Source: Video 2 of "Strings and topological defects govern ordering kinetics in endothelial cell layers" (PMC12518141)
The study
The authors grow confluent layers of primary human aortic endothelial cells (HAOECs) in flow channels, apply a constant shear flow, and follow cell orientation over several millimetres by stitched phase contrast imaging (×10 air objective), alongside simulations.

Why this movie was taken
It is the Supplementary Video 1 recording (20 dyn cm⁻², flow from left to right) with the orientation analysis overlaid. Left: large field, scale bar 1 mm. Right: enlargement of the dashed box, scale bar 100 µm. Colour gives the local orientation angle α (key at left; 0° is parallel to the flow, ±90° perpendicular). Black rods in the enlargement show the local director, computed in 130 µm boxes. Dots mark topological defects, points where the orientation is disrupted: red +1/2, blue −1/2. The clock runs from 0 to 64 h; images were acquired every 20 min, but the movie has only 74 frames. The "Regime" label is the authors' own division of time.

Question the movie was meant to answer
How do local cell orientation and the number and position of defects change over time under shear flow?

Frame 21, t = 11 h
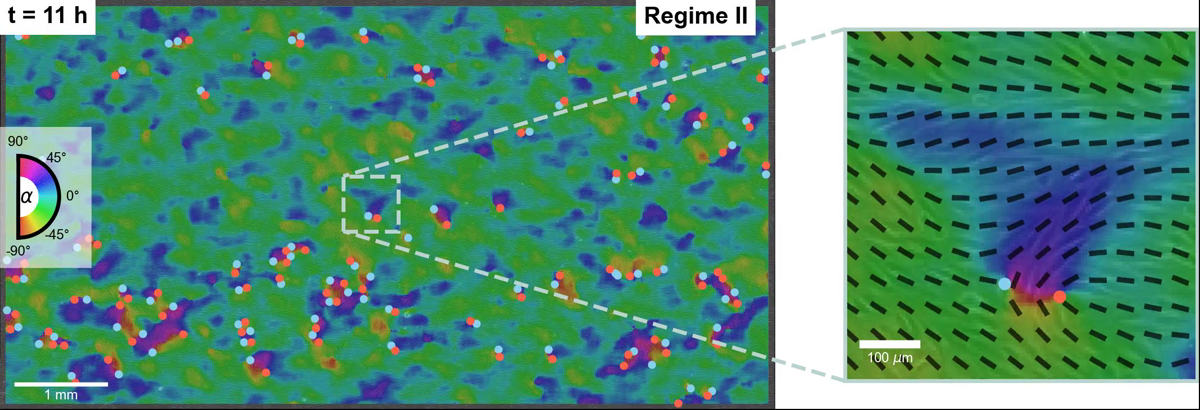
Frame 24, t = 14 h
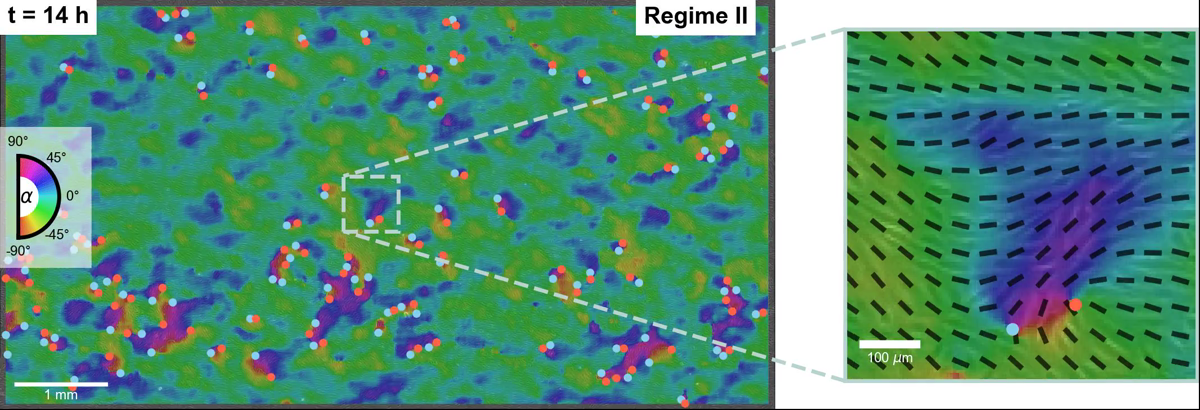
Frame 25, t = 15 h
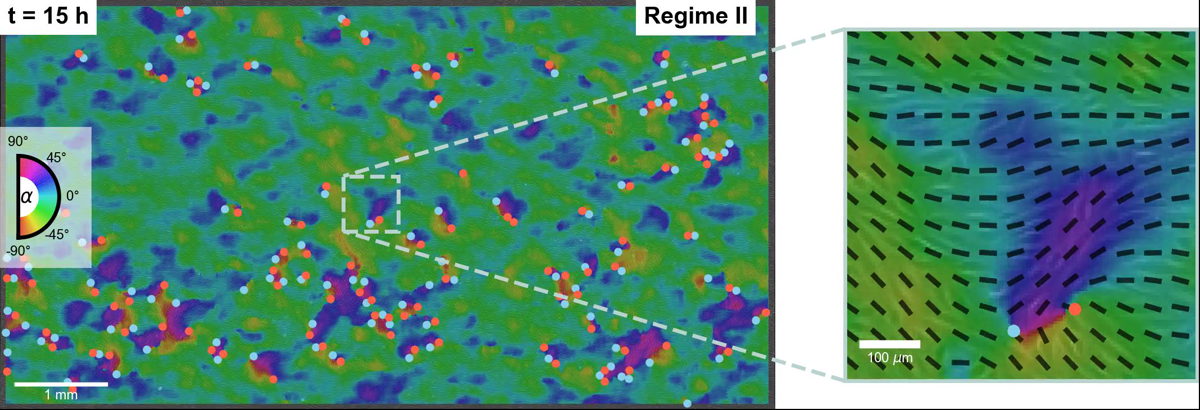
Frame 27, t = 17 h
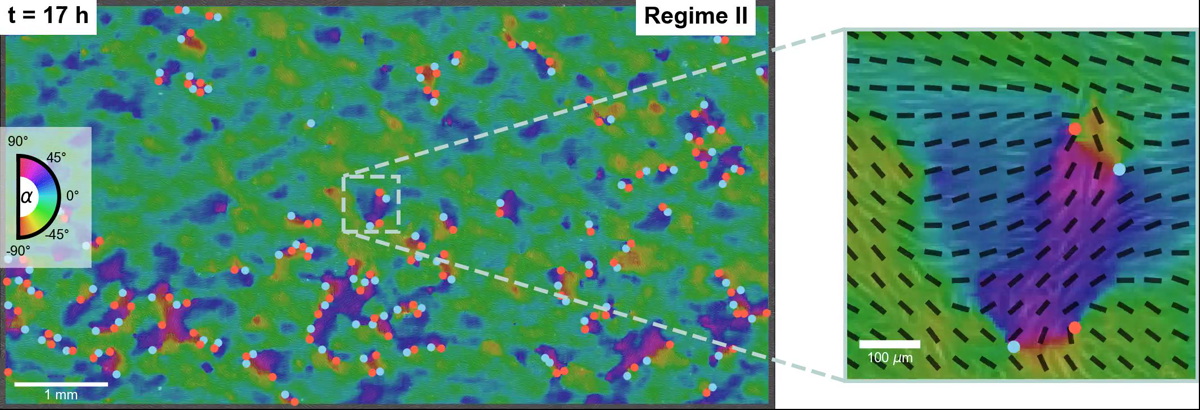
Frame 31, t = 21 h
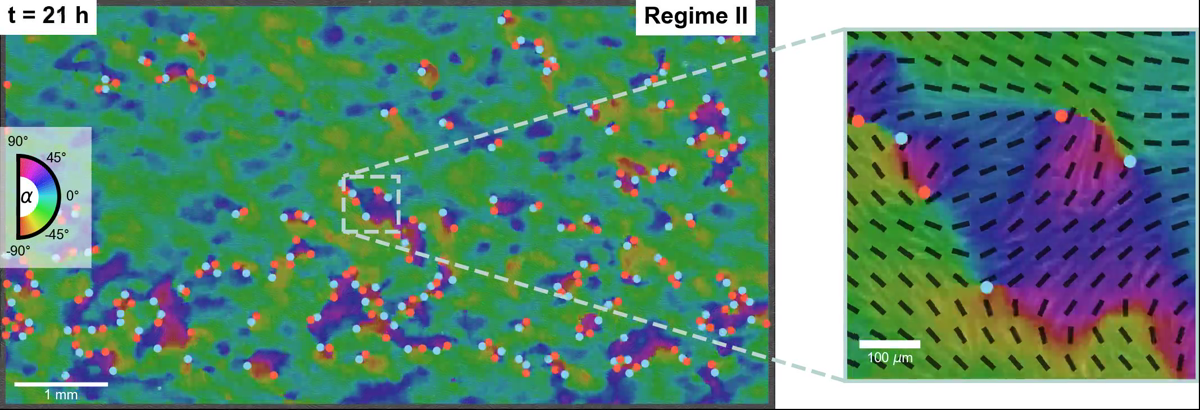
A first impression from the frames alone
Neighbouring groups of opposite tilt steepen together and relax together, as if counter-rotating. Seen: in the enlargement, cells below the holdout lean further negative as the positive core steepens (about 9-15 h). Steep negative cells appear at its tip near 17 h and 29 h, and both sides ease together after about 37 h. Across the layer, steep negative patches often sit beside steep positive ones. Established: simple neighbour alignment should reduce such mismatches, whereas an aligned active or compressed nematic can undulate, with opposite tilts growing as one pattern. Inference: the 10-28 h loss of order may be a transient bend or buckling instability of the aligned sheet, not a set of independent holdouts resisting alignment.

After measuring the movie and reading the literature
Opposite tilts rise together; counter-rotation not shown
In one vessel-lining cell layer under flow, cells tilted to either side became steeper for about a day and then relaxed, but in 10 of 10 time windows neighbouring patches did not turn in opposite directions more than chance, and the loss of order behind it is already reported by the authors.

Three things could not be tested: the cause of the disordering, repetition in a second layer, and the turning of individual cells. Everything below comes from one recording of one layer.

Do neighbouring groups of opposite tilt steepen and relax as one coupled pattern, like a bending sheet, or do they share a general loss of order?

The rise and fall is real. Overlay colour converted to angle matches the printed rods to about 2° and the raw images. In the enlargement, mean positive tilt went from 13° at 8 h to 40° at 26 h and back to 11°; negative tilt went from 22° to 44° and back to 12°, with r=0.95 over 9-55 h. The whole layer does this more weakly. Steep positive cells lie beside steep negative ones well above chance, but equally at 8, 24 and 40 h, and 24 of 71 steep patches at 24 h are single walls through the perpendicular, split by the colour key.

Counter-rotation is not shown. Patches and their opposite surroundings turn oppositely in 0 of 10 windows and together in 3. Only 3 of 17 patches turning more positive at 9-15 h had surroundings turning negative. Patch-level steepening is itself only weakly paired (r -0.04 to 0.28). The enlargement is an exception at 15-24 h, when core and cells below turned oppositely.

Of the first reader's refuters, shuffled pairs are passed, but artificial fields with only the measured two-point statistics give the same pairing, 0.51 and 0.49 against 0.53, and pairing is as strong when no disordering occurs. Observed values still exceed the artificial ones in 3 of 12 comparisons. The growing wavelength is ambiguous: layer-wide power rose most, 2.3-fold, at 0.8-1.2 cycles/mm, but the four quadrants disagree. The simulation forms clear alternating lanes that the cells lack. A 4° undulation would have been missed.

Best explanation (inferred, about 70%): orientations broaden for a time in a continuous director field, so both sides of a border change together. A weak bend instability remains possible.

That the second regime is an instability of the newly aligned layer is the authors' own claim, with order and defects in Fig. 1i and the two kinds of wall in Fig. 4. Seven figures were left unopened when the call allowance ran out. In those opened, joint tilt amplitude is not plotted, but it adds little to the order curve.

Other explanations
1. Wavelength-selecting bend/buckling with counter-rotating neighbours, about 18%. For: layer-wide power of signed tilt between 8 and 25 h rose most at 0.8-1.2 cycles/mm (2.3-fold; neighbouring bands 0.76 and 1.56); bend-cone total rose 1.34-fold against 1.20 for splay, and in the 0.8-1.2 band bend rose 1.9-fold against 1.5; core and below turned oppositely at 15-24 h in the enlargement. Against: the peak does not repeat in quadrants (0.5-1 band: 1.1, 1.7, 4.7, 3.1; 1-1.5 band: 0.5, 1.7, 1.8, 1.1); one-dimensional spectra rise about 1.5-2-fold without a clear peak; few modes fit in the window; 0 of 10 windows show counter-turning. Orientation correlation across flow dips to at most -0.08 at 8-25 h, whereas lanes in the simulation give about -0.35. Limits: the rotation-lobe test is insensitive (simulation -0.07; an injected 12° pattern only -0.05), and an injected 4° pattern is lost in the spectrum.

2. Independent holdouts as the full account, about 5%. Against: both signs become steeper after 8 h and steep area grows layer-wide. For: at pixel level, starting angles of +15 to +45° on average turned back toward the dominant tilt, so most positive patches were in fact eroding.

3. Display artefact as the whole story, about 3%. Against: raw images reproduce it; no exact repeats after the title frames. It does explain part: the ±90° colour seam splits one wall into two apparent groups.

4. Counter-rotation hidden by cell transport: fixed-position turning mixes rotation with drift. Not tested.

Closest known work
Nearest: PMC12518141 (source, opened): same recording, three regimes, active instability, +/- domains and walls. Left as new: only a measurement of joint tilt amplitude and a negative result on counter-turning, both modest.
PMC9165505 (opened at passages): endothelial monolayers adapting to flow pass through transient traction and stress peaks and disordered intermediates, modelled as a nematic; concerns parallel/perpendicular states, not paired opposite tilts.
PMC6533293 (opened at passages): buckling in growing bacterial chains with kink bands separating domains; growth-driven and bacterial, whereas proliferation here is stated as negligible.
PMC11459176 (not opened, abstract only): local nematic order in model monolayers without imposed flow alignment.
Active-nematic bend-instability theory is established knowledge; no open text of it was found in searches 32 and 36.

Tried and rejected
Shuffled tiles (the first reader's refuter) passed at 300-500 µm but are too lenient: phase-randomised fields give the same pairing. At 1 mm with |α|<60° or <45° the 8-24 h pairing is not significant (p=0.07, 0.19). Lag test: tile peak at zero lag, no leader. Patch-ring turning, rotation correlation and spectra, quadrants and injected undulation, simulation as lane control. The structure tensor first disagreed with the overlay; traced to a shift between enlargements. Video 7 velocity was only viewed.

